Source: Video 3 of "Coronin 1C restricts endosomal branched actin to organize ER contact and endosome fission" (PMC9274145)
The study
The authors film late endosomes in living COS-7 cells. Endosomes sort cargo for recycling into a bud, which can split off from the main body (the vacuole) by fission. They study how actin and its regulators are arranged on the bud and how this relates to fission.

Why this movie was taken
It is part of the basic description of several markers around bud fission, in cells with no knockdown. The cell expresses mCh-Rab7 (magenta, late endosomes) and α-actin-mNG (green, a fluorescent nanobody that binds actin, so it also shows actin elsewhere in the cell). Single merged panel, a cropped region of one cell, live confocal imaging (Airyscan), one image every 2 s, played at 2 frames/s. No clock is printed. Scale bar 1 µm. The authors added arrows: the first marks the bud of interest before fission; two later sets mark the bud neck and the departed bud. Many file frames are repeats, and the picture may pause at arrows.

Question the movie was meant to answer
Where is the actin signal relative to the late endosome and its bud before, during and after fission?

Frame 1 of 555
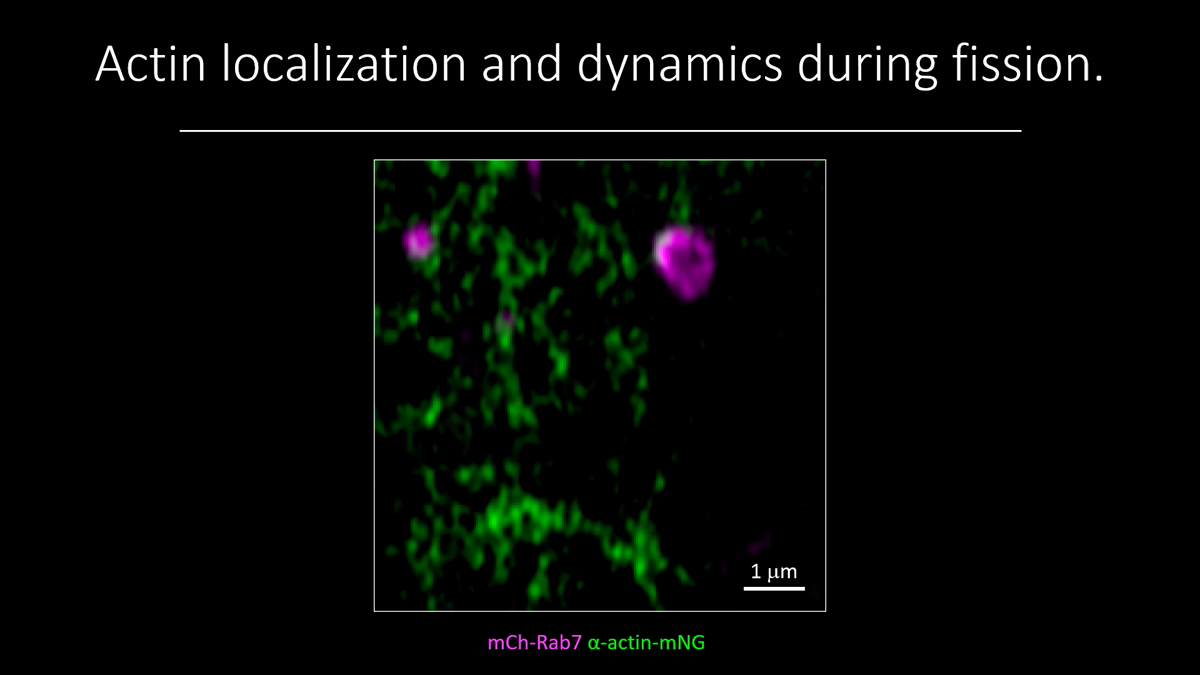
Late endosomes sort incoming cargo: proteins to be degraded stay in the vacuole, while proteins to be recycled gather in a membrane bud that is pinched off and carried away. Rab7, a small GTPase anchored in the late endosomal membrane, outlines these compartments here. In other work, the WASH complex on endosomes activates Arp2/3 to grow small branched actin patches that help form recycling domains and have been linked to their fission. The movie asks where such actin sits on a bud before, during and after it separates. Because the nanobody binds actin throughout the cell, only actin that stays with the endosome as it moves can be assigned to it with confidence.

At the start, the largest late endosome is an intact vacuole about 1 µm across, with Rab7 around a dimmer lumen. Actin overlaps Rab7 along one flank only, the side facing the cytoplasmic actin meshwork, so it forms a local patch and not a full coat. This could be a sorting domain, or simply meshwork pressed against the membrane. A smaller Rab7 compartment also carries actin at one edge, and a faint Rab7 spot lies within the meshwork. The large vacuole tapers slightly at one end, but no distinct bud or neck is resolved yet, and no fission is under way.

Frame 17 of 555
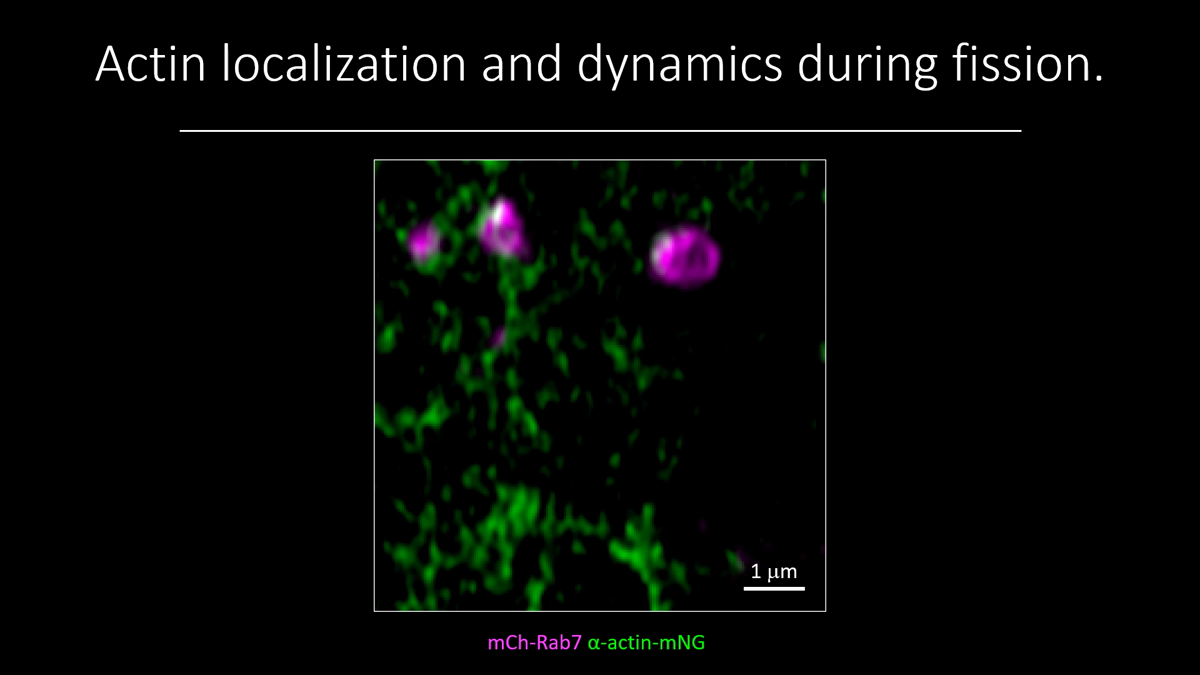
A second late endosome has entered the imaged area, next to the smaller compartment. It probably moved in from beyond the crop, where a sliver of Rab7 was visible earlier, though a rise into the focal plane is also possible. It is roughly 0.8 µm long and tapers toward one end, where actin overlaps Rab7 most strongly. That asymmetry would fit a sorting domain starting to form a bud, but no neck is resolved and the actin meshwork also touches this endosome.

The large vacuole has lost its taper but stays slightly oval, with its long axis now pointing toward the actin-bearing side, so the earlier point was probably a passing deformation of a pliable membrane rather than a bud. Its actin patch keeps its strength on the same flank although the nearby meshwork has thinned to roughly two-thirds. This weakens the idea of meshwork merely pressed against it and favours actin held at a membrane domain, probably by continued Arp2/3-driven assembly. No fission is visible.

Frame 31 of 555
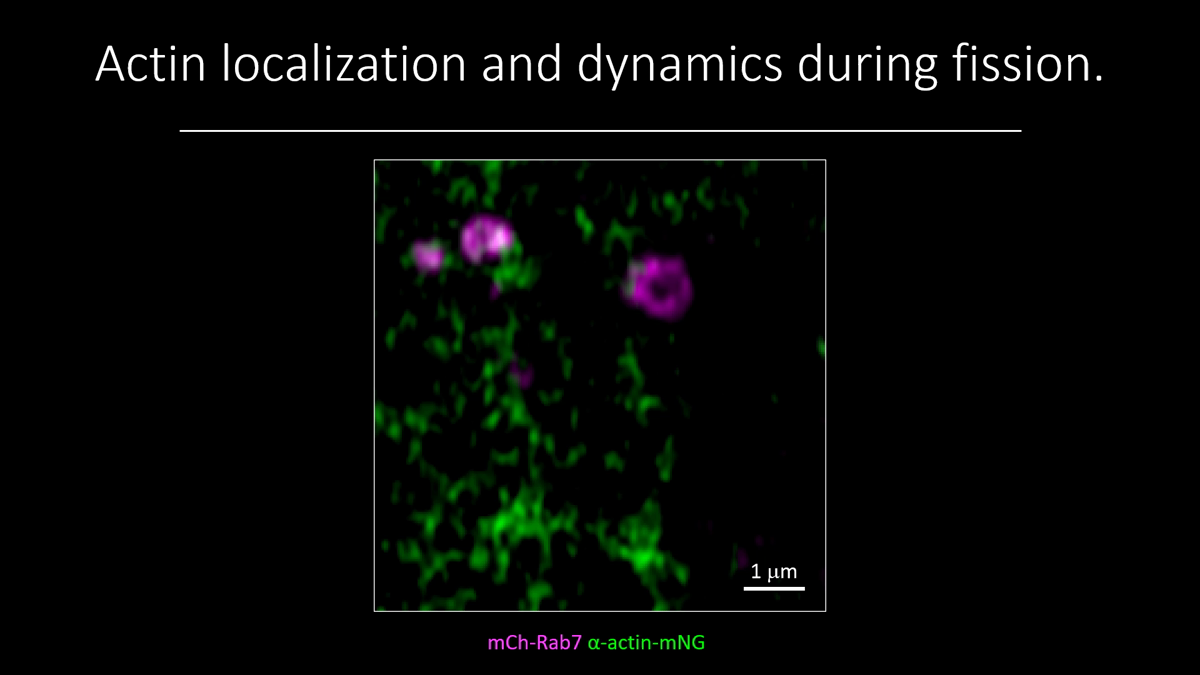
The large late endosome travels about 0.6–0.7 µm toward the actin meshwork, and what remains of its actin patch goes with it, on the same flank. That is the test set at the start: actin that keeps its place on a moving membrane is most likely anchored there, probably by WASH and Arp2/3 renewing filaments at one domain. The patch has nevertheless fallen to about a quarter of its earlier signal within 2 s, so the site is steadier than the filaments on it; fast disassembly or a slight shift out of focus would explain the loss, as Rab7 is also somewhat dimmer. The rim now encloses a clearer dark lumen. The vacuole's outline is slightly angular, but it has no bud or neck.

The second late endosome has rounded up, so its earlier taper was probably also a transient deformation. Its strongest actin–Rab7 overlap has shifted from the former tip to the side facing the large vacuole, next to a dense actin cluster. The endosome may have rotated, or one patch may have disassembled as another formed. A faint Rab7 spot borders this cluster and another lies deeper in the meshwork; neither can be traced to a parent endosome. No fission is visible.

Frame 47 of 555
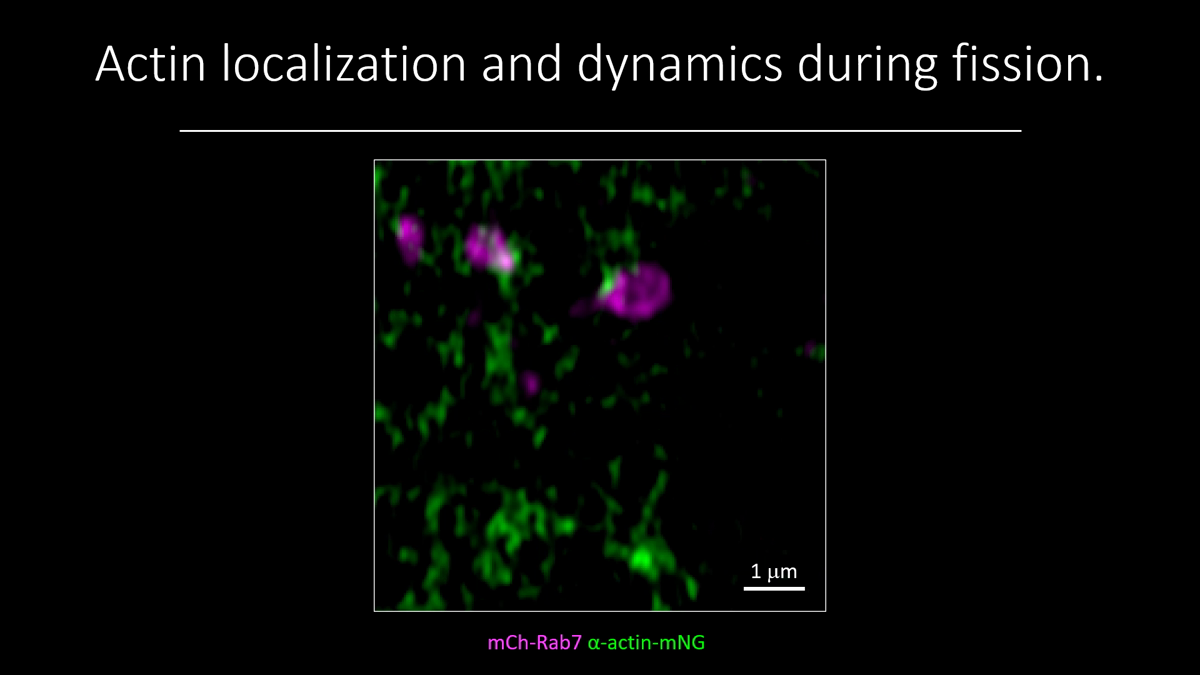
The large late endosome now seems to send out a thin membrane extension, the first bud-like structure in this movie. A faint Rab7 process about 0.5 µm long leaves the side that has carried the actin patch throughout. Its low signal fits a tubule narrower than the resolution limit, probably drawn out by a microtubule motor, though a small Rab7 vesicle touching the vacuole would look similar. Actin is now denser and lies beside the base of the process, with little along its length. This would fit branched actin marking the domain from which membrane is extruded. The lumen is less distinct, perhaps because the optical section now cuts nearer the vacuole's surface.

The second endosome tapers again, and actin overlaps Rab7 most strongly at the new tip, on the side where the overlap was before. The return of the taper makes a persistent sorting domain there more plausible than my earlier reading of a purely transient deformation. Neither endosome has visibly undergone fission.

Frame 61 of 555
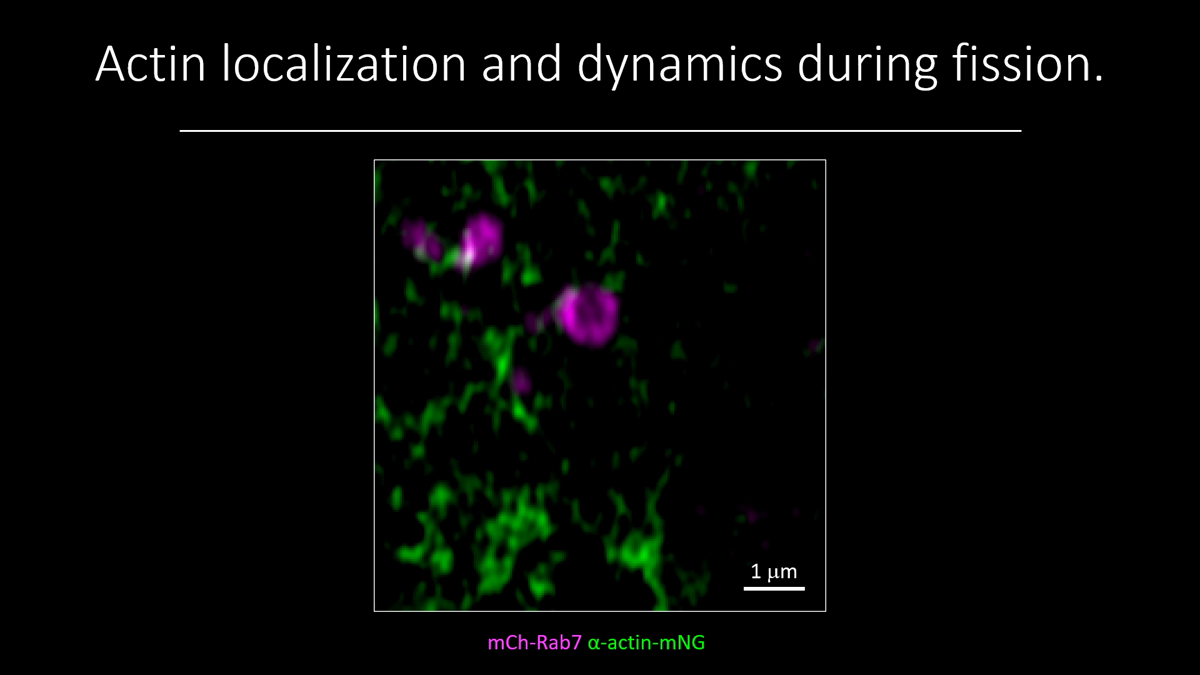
The large late endosome now carries a process that is very probably a true bud. The vacuole has moved roughly 0.9 µm in the direction the process points, and the process has kept its place at its leading side. A small Rab7 vesicle merely touching the vacuole would be unlikely to do this. The bud has a slightly swollen end joined to the vacuole by thinner, fainter Rab7, so a neck may be forming. A microtubule motor is probably pulling, perhaps at the bud.

The actin patch is still on the vacuole's flank beside the bud's base, though less bright, and a second faint actin spot now overlaps the bud near the neck. This may be branched actin assembling there, but a passing filament could look the same. Rab7 still bridges bud and vacuole, so no fission is visible.

On the second endosome, the strongest actin overlap has switched to the side facing the smaller compartment, which now looks two-lobed. This weakens my case for a sorting domain fixed on one side, unless the endosome rotated.

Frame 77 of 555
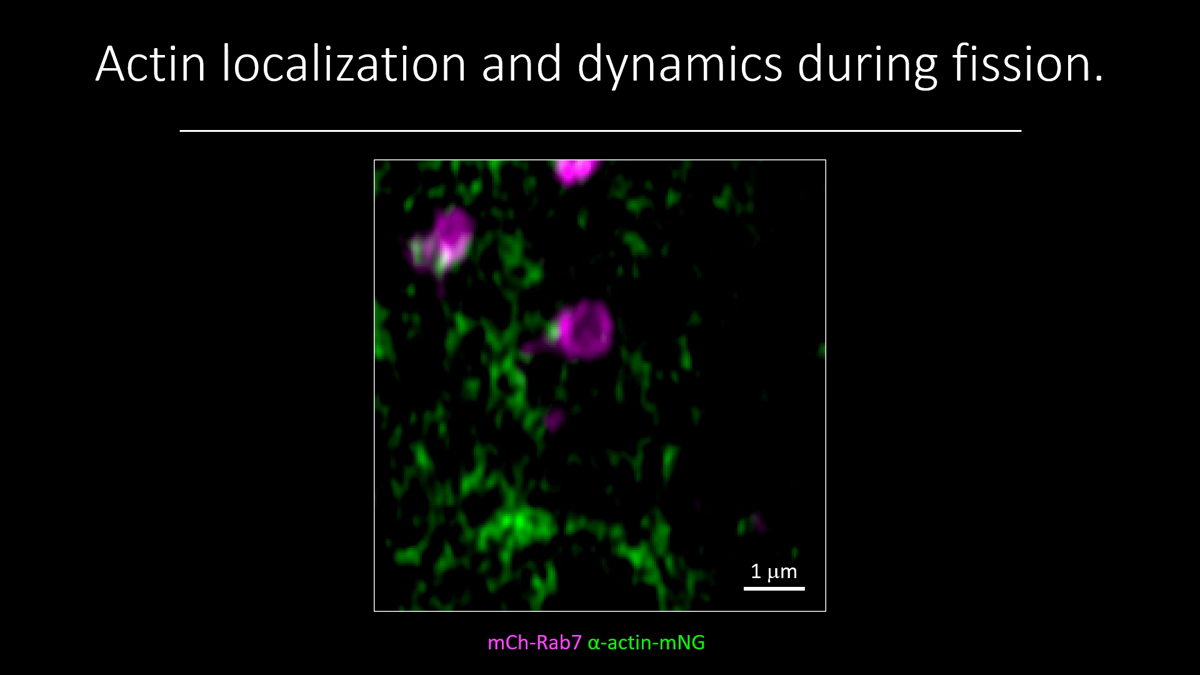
The large late endosome keeps its bud attached, so the bud is a lasting membrane domain that has not yet been cut. The vacuole shifts about 0.3 µm and the bud moves with it, still roughly 0.5 µm long. Its end is still slightly swollen and carries more Rab7 than the narrower stretch joining it to the vacuole, so the neck suggested earlier remains plausible. A very faint Rab7 thread trails from the tip, which may be a finer tubule under pull from a motor or tether.

The actin patch has regained signal, about fourfold, as a compact spot beside the bud's base, which would fit a burst of local Arp2/3 assembly. The faint actin on the bud near the supposed neck is gone, and a trace now lies by the tip next to the meshwork, so neither is yet convincing bud actin.

The second endosome and the smaller compartment now abut, with actin at their junction and on the latter's outer side; docking or fusion cannot be told apart. A thin Rab7 process emerges near the brightest actin, possibly another tubule. No fission is visible.

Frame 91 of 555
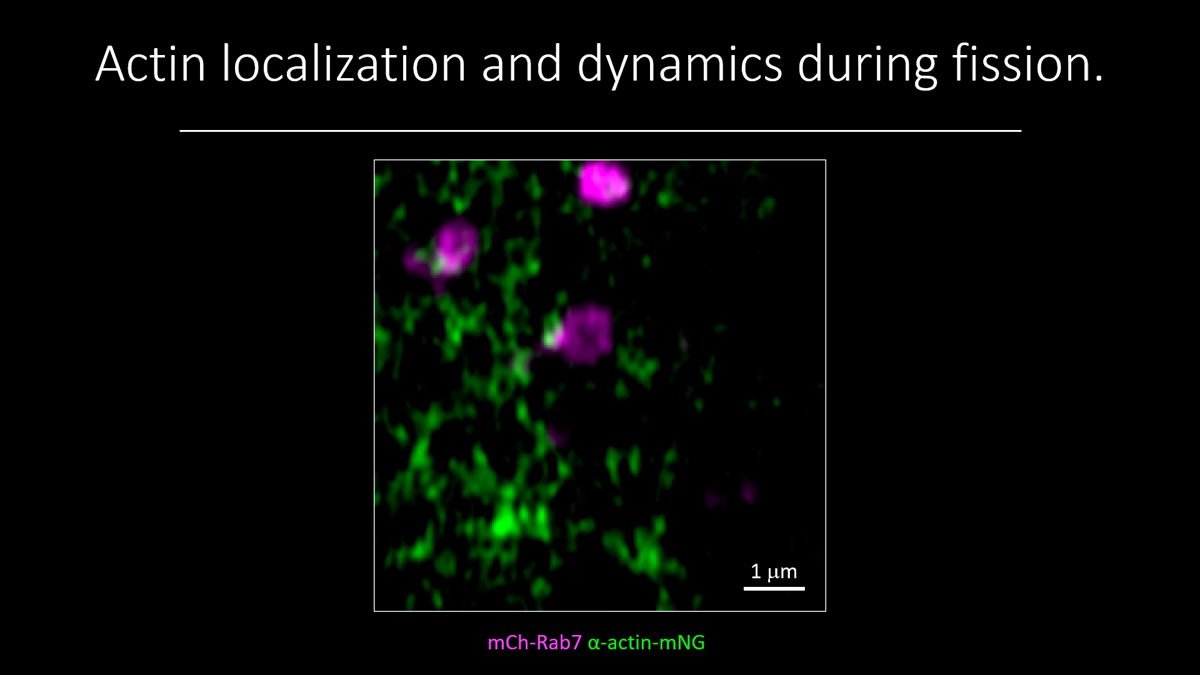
The large late endosome seems to be drawing its bud out thinner and longer while holding the vacuole almost still. Rab7 fades along the process but reappears faintly at a new actin spot about 0.7 µm from the vacuole, compared with a bud length of about 0.5 µm before. This would fit a motor pulling the tip, or actin anchoring it. The actin trace near the tip is now a clearer overlap, though the adjoining meshwork could contribute. The thin stretch may be a forming neck, but Rab7 there is too dim to tell a continuous tubule from a break, so I cannot call fission.

The base patch remains and brightens where it overlaps Rab7, consistent with continued filament assembly at that domain.

The second endosome keeps its thin Rab7 process, supporting a real tubule. Its smaller neighbour stays joined or docked, with actin concentrated between them. Another strongly Rab7-positive endosome moves in without an obvious actin patch, so patches are not equally prominent on every late endosome.

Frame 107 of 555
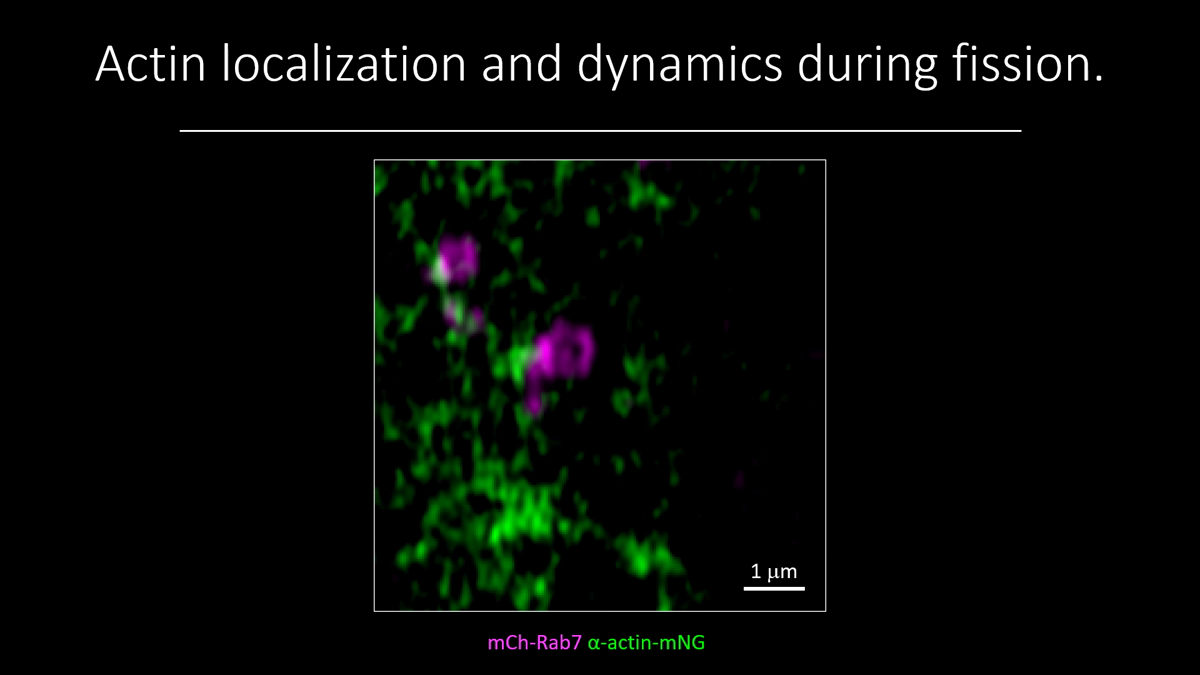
The large late endosome still holds its bud, which now reads as a stout, continuous Rab7 process about 0.8 µm long with a slightly brighter end. The dim stretch last time was therefore probably thin or out-of-focus tubule rather than a break, unless the nearby faint Rab7 spot, no longer seen separately, has joined the process.

The bud has swung to a new direction as the vacuole moved about 0.4 µm toward the former distal actin spot. Actin now forms a larger patch beside the bud's base, overlapping a Rab7-rich shoulder, while the tip carries almost none. This weakens my idea of actin anchoring the tip and favours assembly near the base, though the vacuole may have merged its patch with that meshwork spot.

The second endosome keeps a strong actin patch. Two small Rab7 spots with actin between them now lie about 1 µm away; they could be its neighbour undocking or a tubule cut off, and the sampling cannot tell which. The large endosome's bud has not undergone fission.

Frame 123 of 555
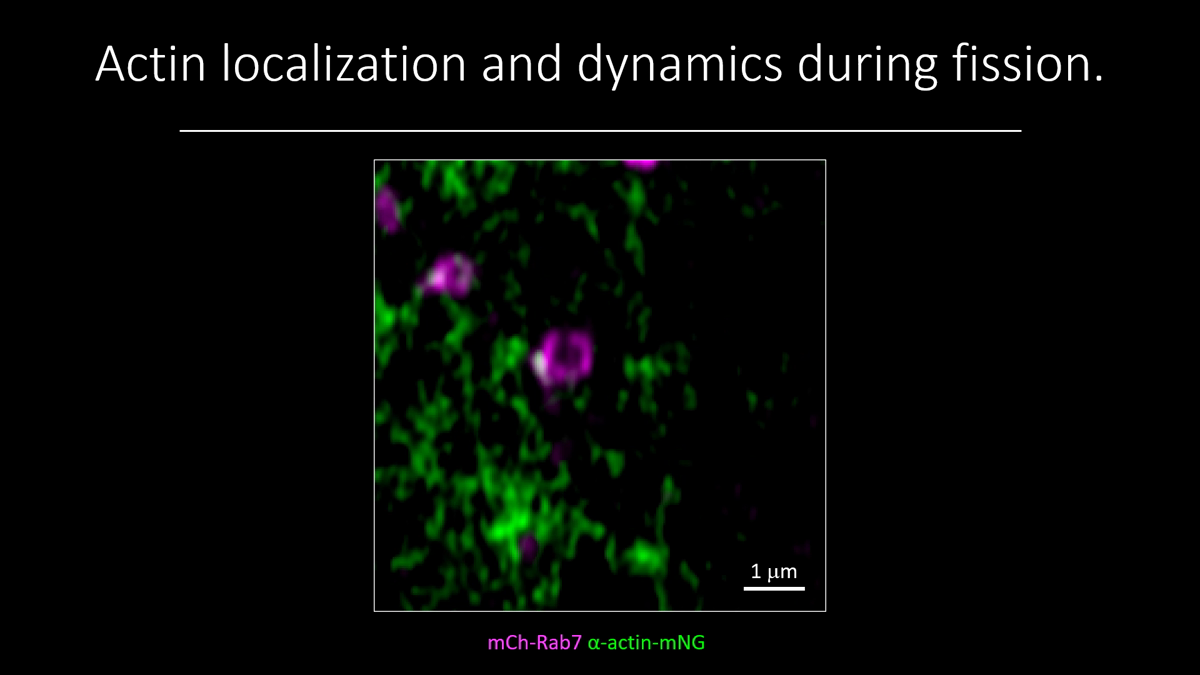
The large late endosome no longer shows its stout bud. Only a faint Rab7 stub about 0.4 µm long remains below the actin-bearing flank, and a separate dim Rab7 spot lies about 1 µm from the vacuole. The bud has probably retracted or tilted out of focus. The spot is a weak candidate for a cut-off end: it carries much less Rab7 than the bright bud end did, and it lies within about 0.3 µm of where a free faint Rab7 spot was two images ago, one that had been drifting near this endosome since before the bud formed. With no cut seen, fission is possible but not favoured.

The vacuole has rounded around a clear lumen, as expected if a pull on it has eased. Its actin is now a compact, bright patch overlapping Rab7 beside the stub, with a gap to a separate actin cluster. The broad patch last time therefore probably included neighbouring meshwork, while the anchored part stays at the bud's base.

The second endosome tapers again toward its actin-rich side, which revives the case for a sorting domain there. The two small Rab7 spots near it are gone, so their origin stays unresolved.

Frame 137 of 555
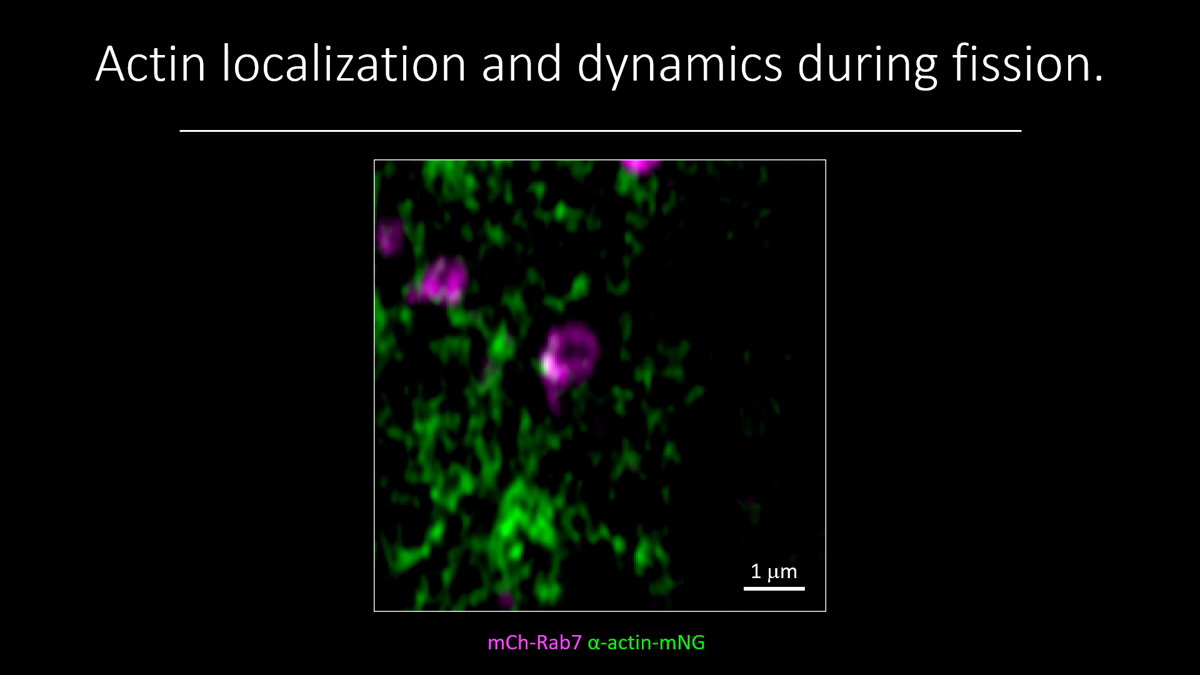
The large late endosome has its bud again: a continuous, tapering Rab7 process about 0.5 µm long emerges from the same site as the earlier stub. The domain has therefore lasted, and the earlier shortening more likely reflected partial retraction or tilt out of focus than loss of the whole bud. The separate dim Rab7 spot is gone, so a small tip piece leaving and the remaining stub being drawn out again cannot be excluded; I would no longer favour fission there.

The actin patch is still bright beside the bud's base, with almost none along the process. Rab7 is also stronger on this flank than around the rest of the rim, perhaps because membrane is crowded or folded where the bud leaves. This supports actin assembly at the base, but no actin-marked neck is visible yet.

The second endosome keeps its side process, but the strong actin at its base has faded and weaker overlaps lie elsewhere on the rim, so its actin domain looks less stable than the large endosome's.

